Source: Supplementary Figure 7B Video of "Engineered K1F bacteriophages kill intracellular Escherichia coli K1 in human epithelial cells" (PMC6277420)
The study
The authors engineer a GFP-labelled version of phage K1F, a virus specific for E. coli carrying the K1 capsule, and add it with RFP-expressing E. coli EV36 (a K-12/K1 hybrid displaying the K1 capsule) to cultured T24 human urinary bladder epithelial cells, to study phage, bacteria and human cells together.

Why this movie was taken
It is a live time-lapse of T24 cells given both bacteria and phage; a companion movie (7A) has bacteria without phage. Red: RFP in the bacteria. Green: GFP on the phage capsid. Blue: NucBlue, nuclei. Grey/white: probably SiR-tubulin, microtubules of the T24 cells (from the methods; not stated for this file). Single merged panel, live, on a spinning disk microscope. The usual protocol was bacteria for 60 min, then phage for 60 min, but timing may differ here. 92 frames; frame interval, total duration and scale are not known, and no clock or scale bar is visible in the frames shown.

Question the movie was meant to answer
Where are the phage and bacterial signals relative to each other and to the human cells, and does this change over time?

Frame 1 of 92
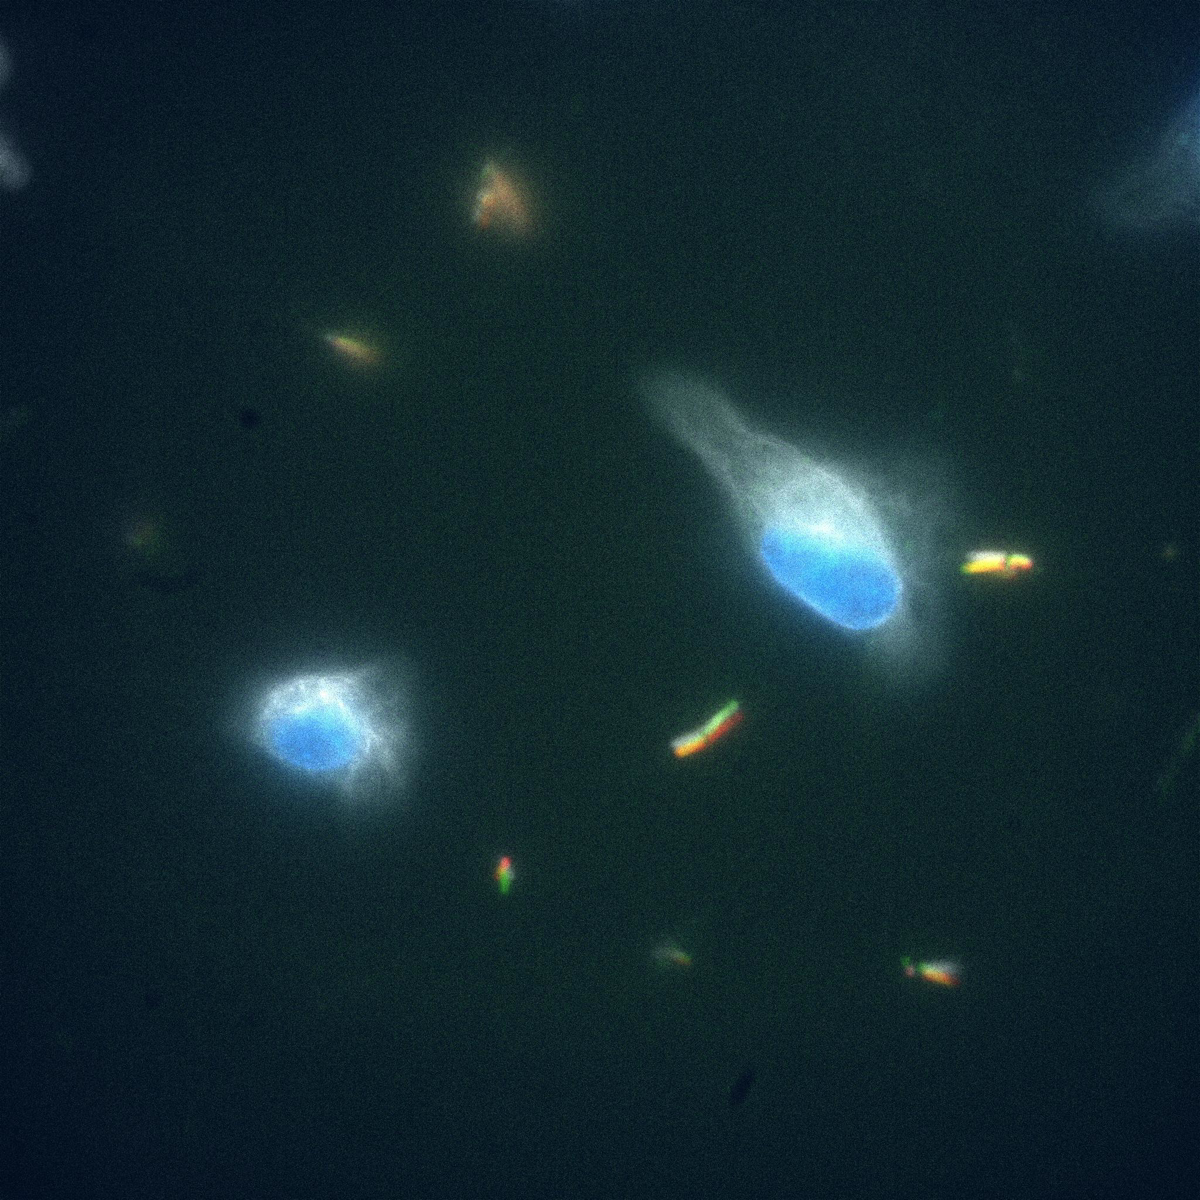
Three partners share this culture: T24 bladder epithelial cells, K1-capsulated E. coli EV36, and phage K1F. K1F is known to recognise the polysialic acid capsule with tail-spike endosialidases, which cut it as the phage reaches the cell surface. It then injects its DNA, assembles new capsids and lyses the host. Human cells can take up bacteria, which might shelter them or carry attached phage inside, so the movie asks where phage and bacteria go relative to the T24 cells.

At the start, two T24 cells are well in view, each with a smooth, intact NucBlue-stained nucleus. Probable SiR-tubulin shows microtubules densest beside the nucleus, probably near the centrosome; one cell extends a long process, while the other is compact. Most bacteria lie outside the tubulin-labelled cell bodies, one pair close to the elongated cell's edge. They are still rod-shaped, some paired end to end as if dividing or recently divided, so these have not visibly lysed.

Capsid GFP accompanies RFP on most rods, consistent with adsorbed phage or new capsids being made inside. The signals sit side by side with offsets that differ between rods, so bacterial movement between sequential exposures probably separates them; fine co-localisation cannot be judged, nor can one plane establish uptake.

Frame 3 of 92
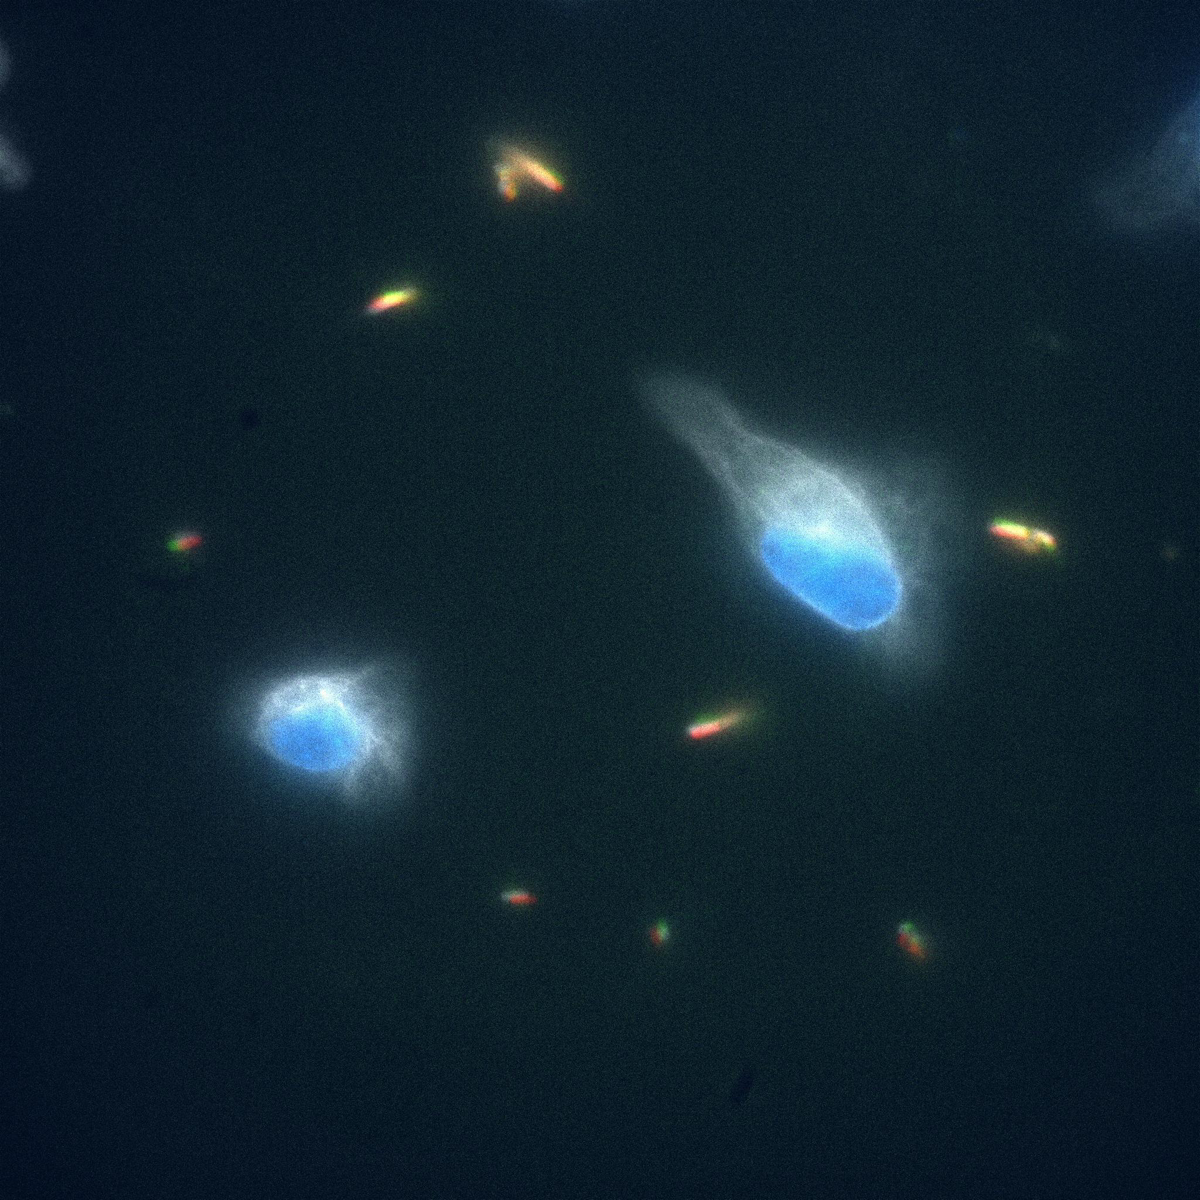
The bacteria are loose in the medium over this short interval, jostling and turning while the T24 cells stay still. Neighbouring rods shift by up to roughly a body length in different directions, and some swing to a new angle or tip partly out of focus. That argues against a shared flow and fits Brownian tumbling of unattached cells; sustained swimming would probably carry them farther, though the unknown frame interval leaves this open. The pair beside the elongated T24 cell turns as one unit, so its two rods are still joined, and it moves slightly away, so it is not firmly attached there.

Capsid GFP travels with the RFP of each rod, supporting real phage–bacterium association, either adsorbed or internal. Their offset changes as rods turn, which strengthens the sequential-exposure explanation. The fading diffuse GFP background is probably bleaching, so it does not show free phage being adsorbed. No followed rod bursts, and neither lysis nor uptake is visible. T24 nuclei and microtubules are unchanged.

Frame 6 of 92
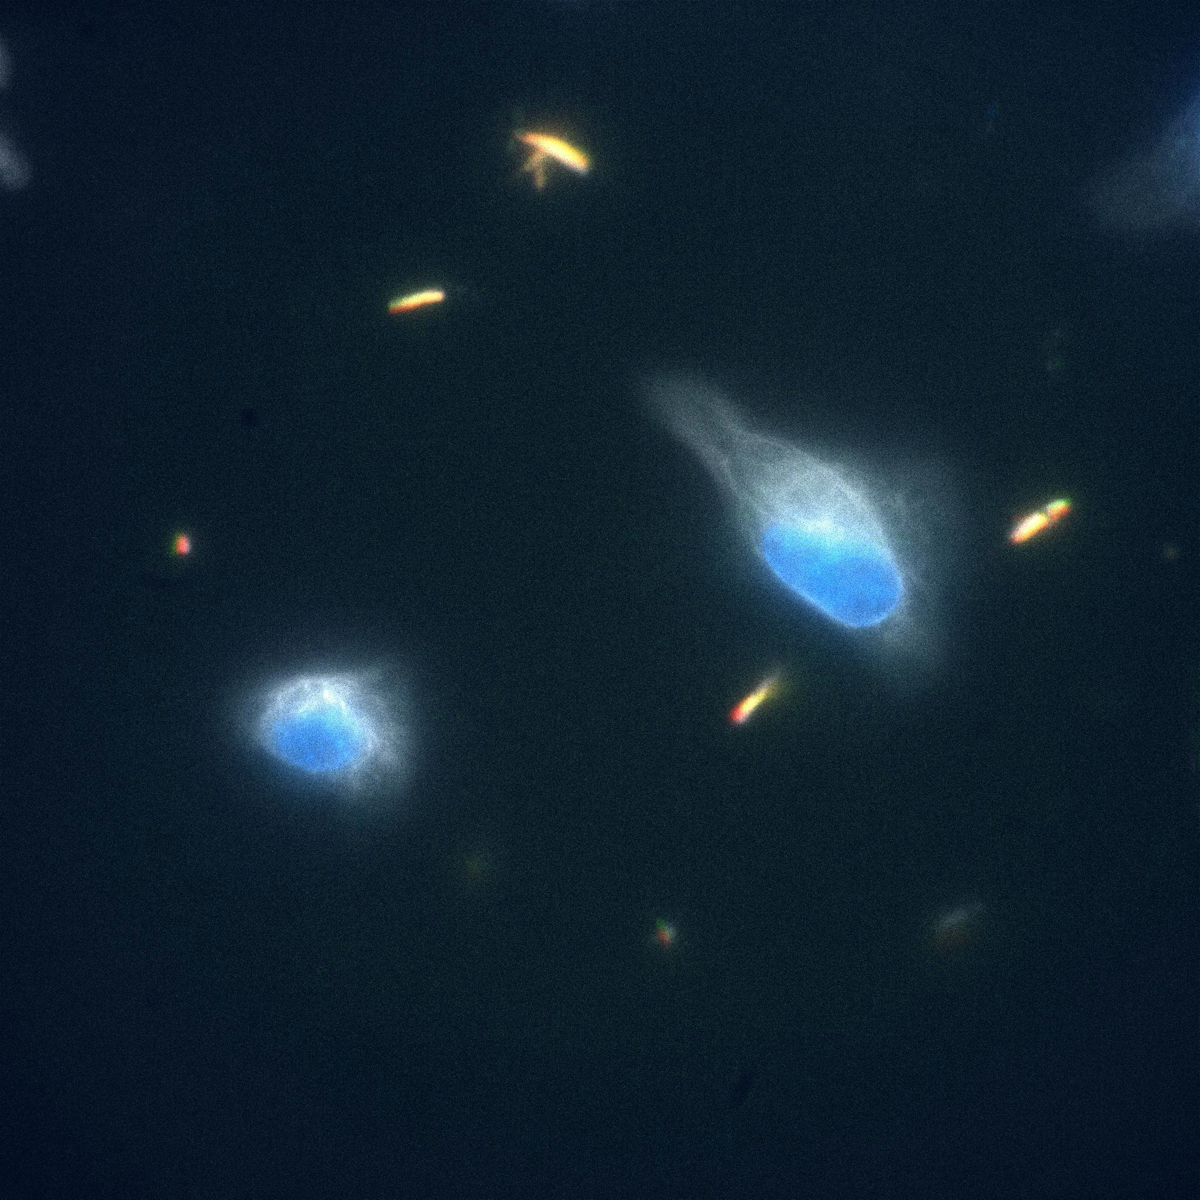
The bacteria keep tumbling freely, and phage signal stays with them. The rod nearest the clustered bacteria swings back and forth, and once it is nearly still, capsid GFP and RFP overlap along almost its whole length. This favours phage spread over or inside the cell rather than at one pole, although RFP leaking into the GFP channel could add to the overlap. The cluster, one long rod with smaller pieces branching from it, turns and drifts as a unit, so its members are probably stuck together.

Two rods below the T24 cells abruptly blur and dim. Lysis could also dim RFP, but blurred outlines remain and one partly returns, so they have probably left the focal plane. The rod below the elongated T24 cell moves closer early, then hovers with one end out of focus, without clear contact or uptake. The joined pair remains intact, and T24 nuclei and microtubules show no clear response.

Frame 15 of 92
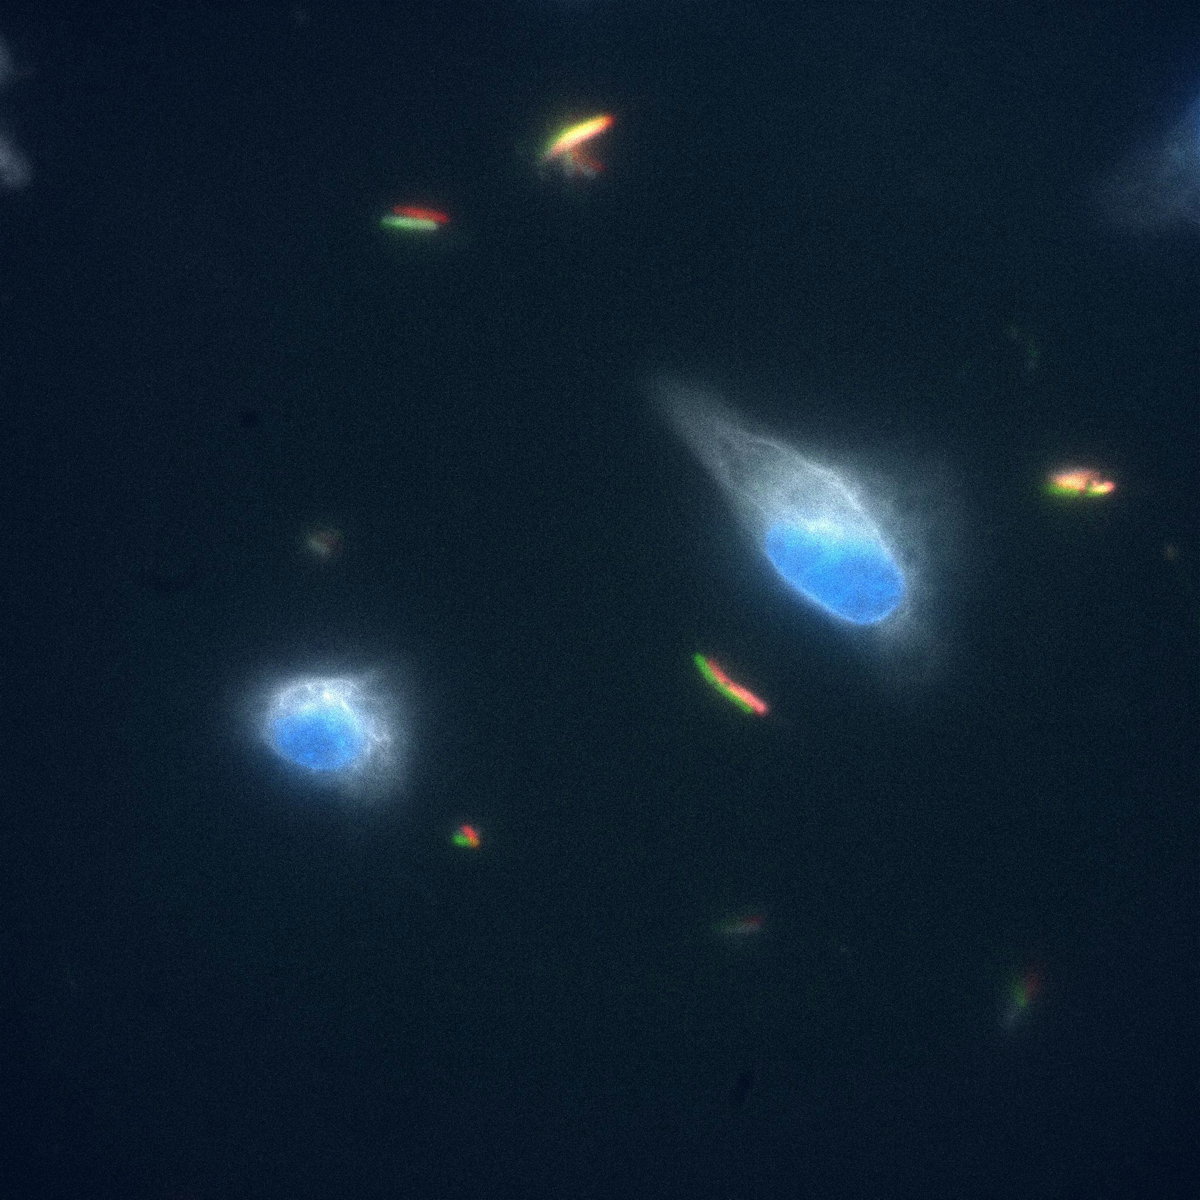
The bacteria remain suspended and keep tumbling. The rod below the elongated T24 cell settles one doubt: it fades almost completely, then returns sharp, whole and carrying both signals, so it left the focal plane rather than lysed or entered the cell. An end-on rod travels steadily toward the space above the compact cell, so slow convection or weak motility may add to Brownian motion.

A faint, curved thread drifts and flexes in the medium beyond the joined pair. It carries weak capsid-channel and tubulin-channel signal but almost no RFP, so leaking RFP cannot explain its capsid-channel signal. It could be phage-decorated debris, capsule or DNA, or a filament that holds dye; nothing here identifies it. Not all capsid-channel signal therefore sits on RFP-positive rods.

The rod near the cluster gives two parallel images of RFP and capsid GFP that overlapped earlier, as expected if it moved between exposures. The GFP image fills the rod rather than forming puncta, which fits dense surface phage, internal capsids or bleed-through. Some bacteria also show tubulin-channel signal; since E. coli lacks eukaryotic microtubules, bleed-through or nonspecific dye is likely. Both T24 nuclei remain intact.

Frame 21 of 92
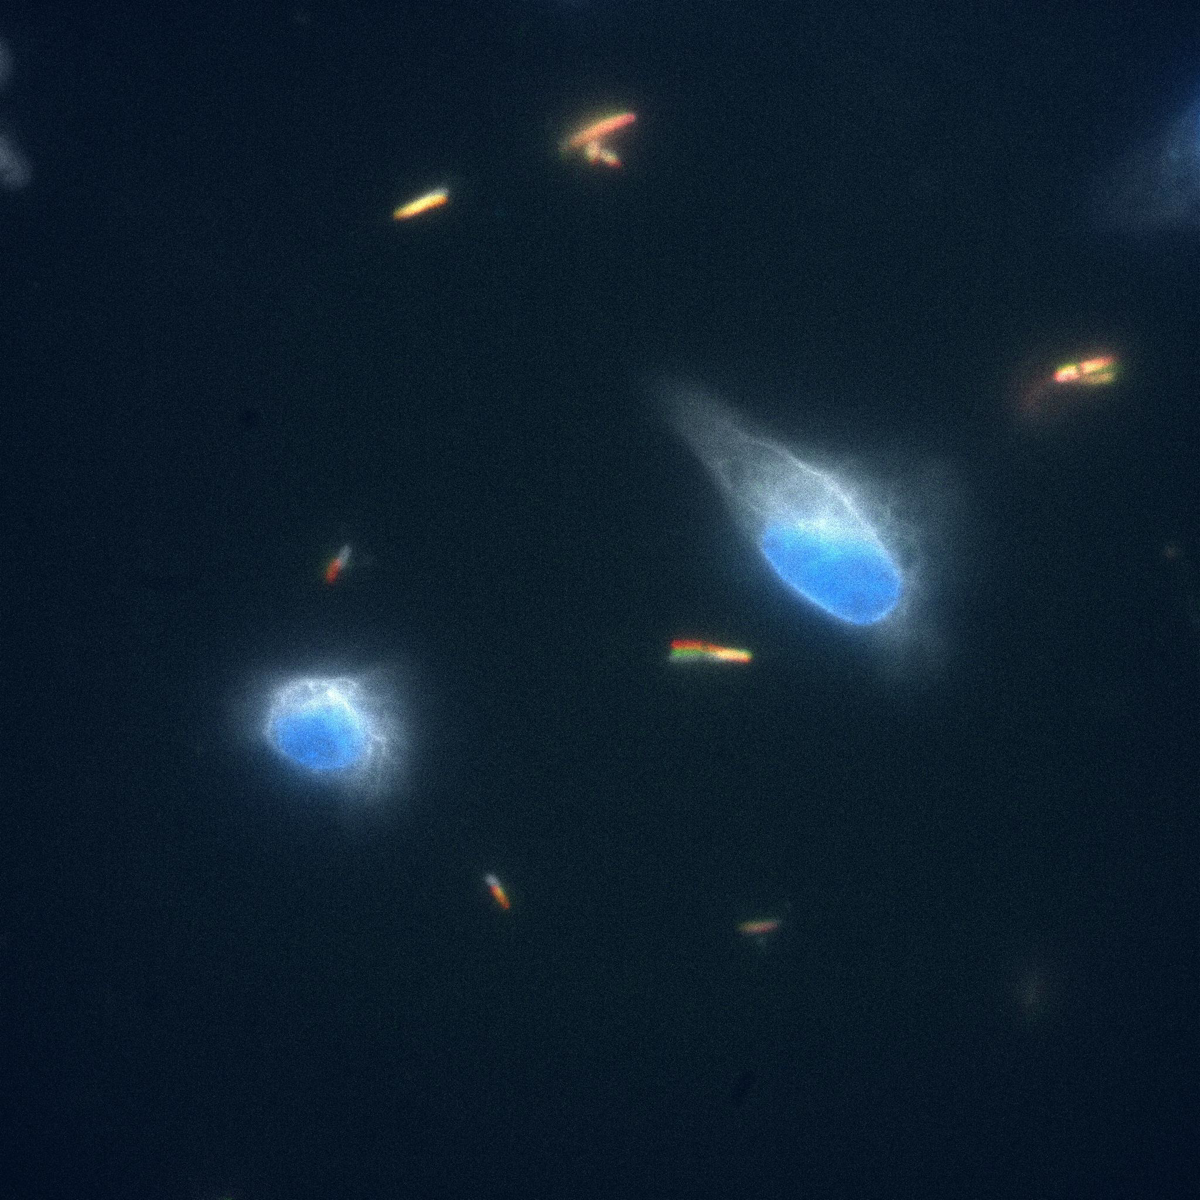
The bacteria are still free in the medium, and phage signal still travels with them. The joined pair beside the elongated T24 cell swings through a large angle and drifts more than a body length along the cell's flank, keeping the gap between its two halves. It therefore remains joined and unattached to the T24 cell. A faint RFP haze appears beside it late in the interval. This could be RFP leaking from a lysed cell, but the pair stays bright and the haze is elongated, so an out-of-focus neighbour or trailing cell is more likely.

The rod below the elongated cell alternates between overlapping RFP and GFP and separate, parallel rod-shaped copies, with a third copy in the probable tubulin channel. Sequential exposure explains this, but bleed-through would also be displaced, so the offset does not prove that the GFP is capsid. The two small rods near the compact cell tip from nearly end-on to side-on, while the lower-right rod fades, probably leaving focus. T24 nuclei and microtubules show no clear response.

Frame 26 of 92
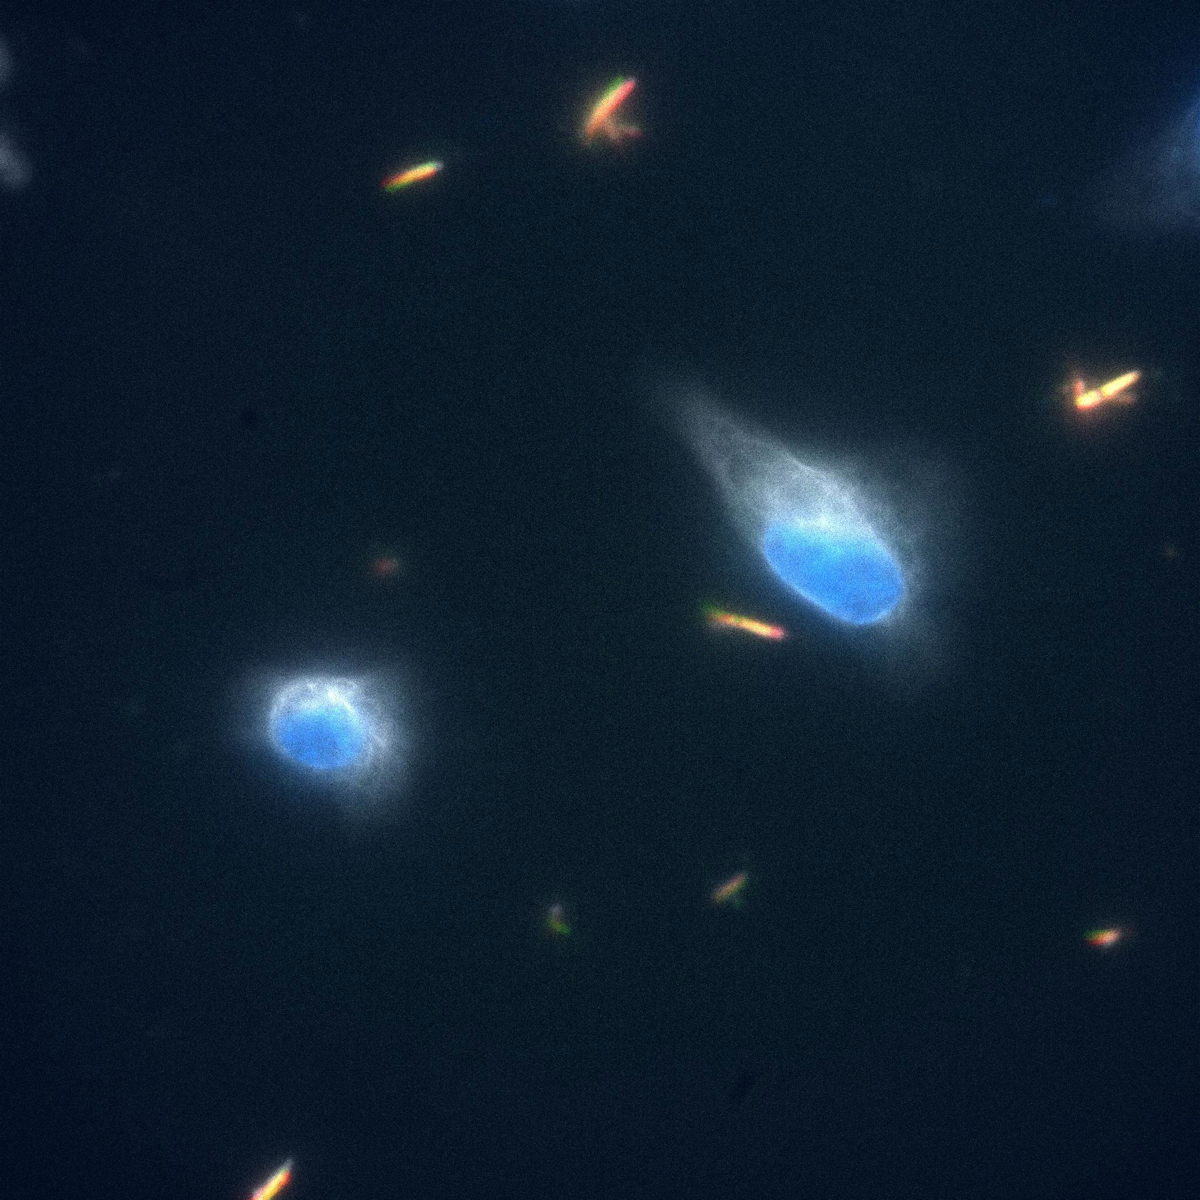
The bacteria are still suspended, and the haze beside the joined pair now proves to be another bacterium rather than RFP leaking from a lysed cell. It sharpens into a rod angled off one end, making a V that turns together, so the "pair" belongs to a small clump. A faint curved thread with capsid-channel signal but little RFP now trails from the pair's other end and follows it, so sticky material may help hold the clump; incomplete separation after division is the alternative.

The rod below the elongated T24 cell shows a faint mid-length gap, probably a dividing cell or an unseparated pair. It drifts right up to the nuclear flank, leaving less than a fifth of its own length between its near end and the nucleus in frames 24-26, while swinging back and forth. A brief tether is possible, but both ends shift and no uptake is visible.

The lower-right rod returns with RFP and GFP, confirming that it had left focus. The two small rods near the compact cell dim; one looks mostly GFP-positive just after being RFP-dominated, so movement through focus between exposures explains this better than lysis. T24 nuclei and microtubules show no clear response.

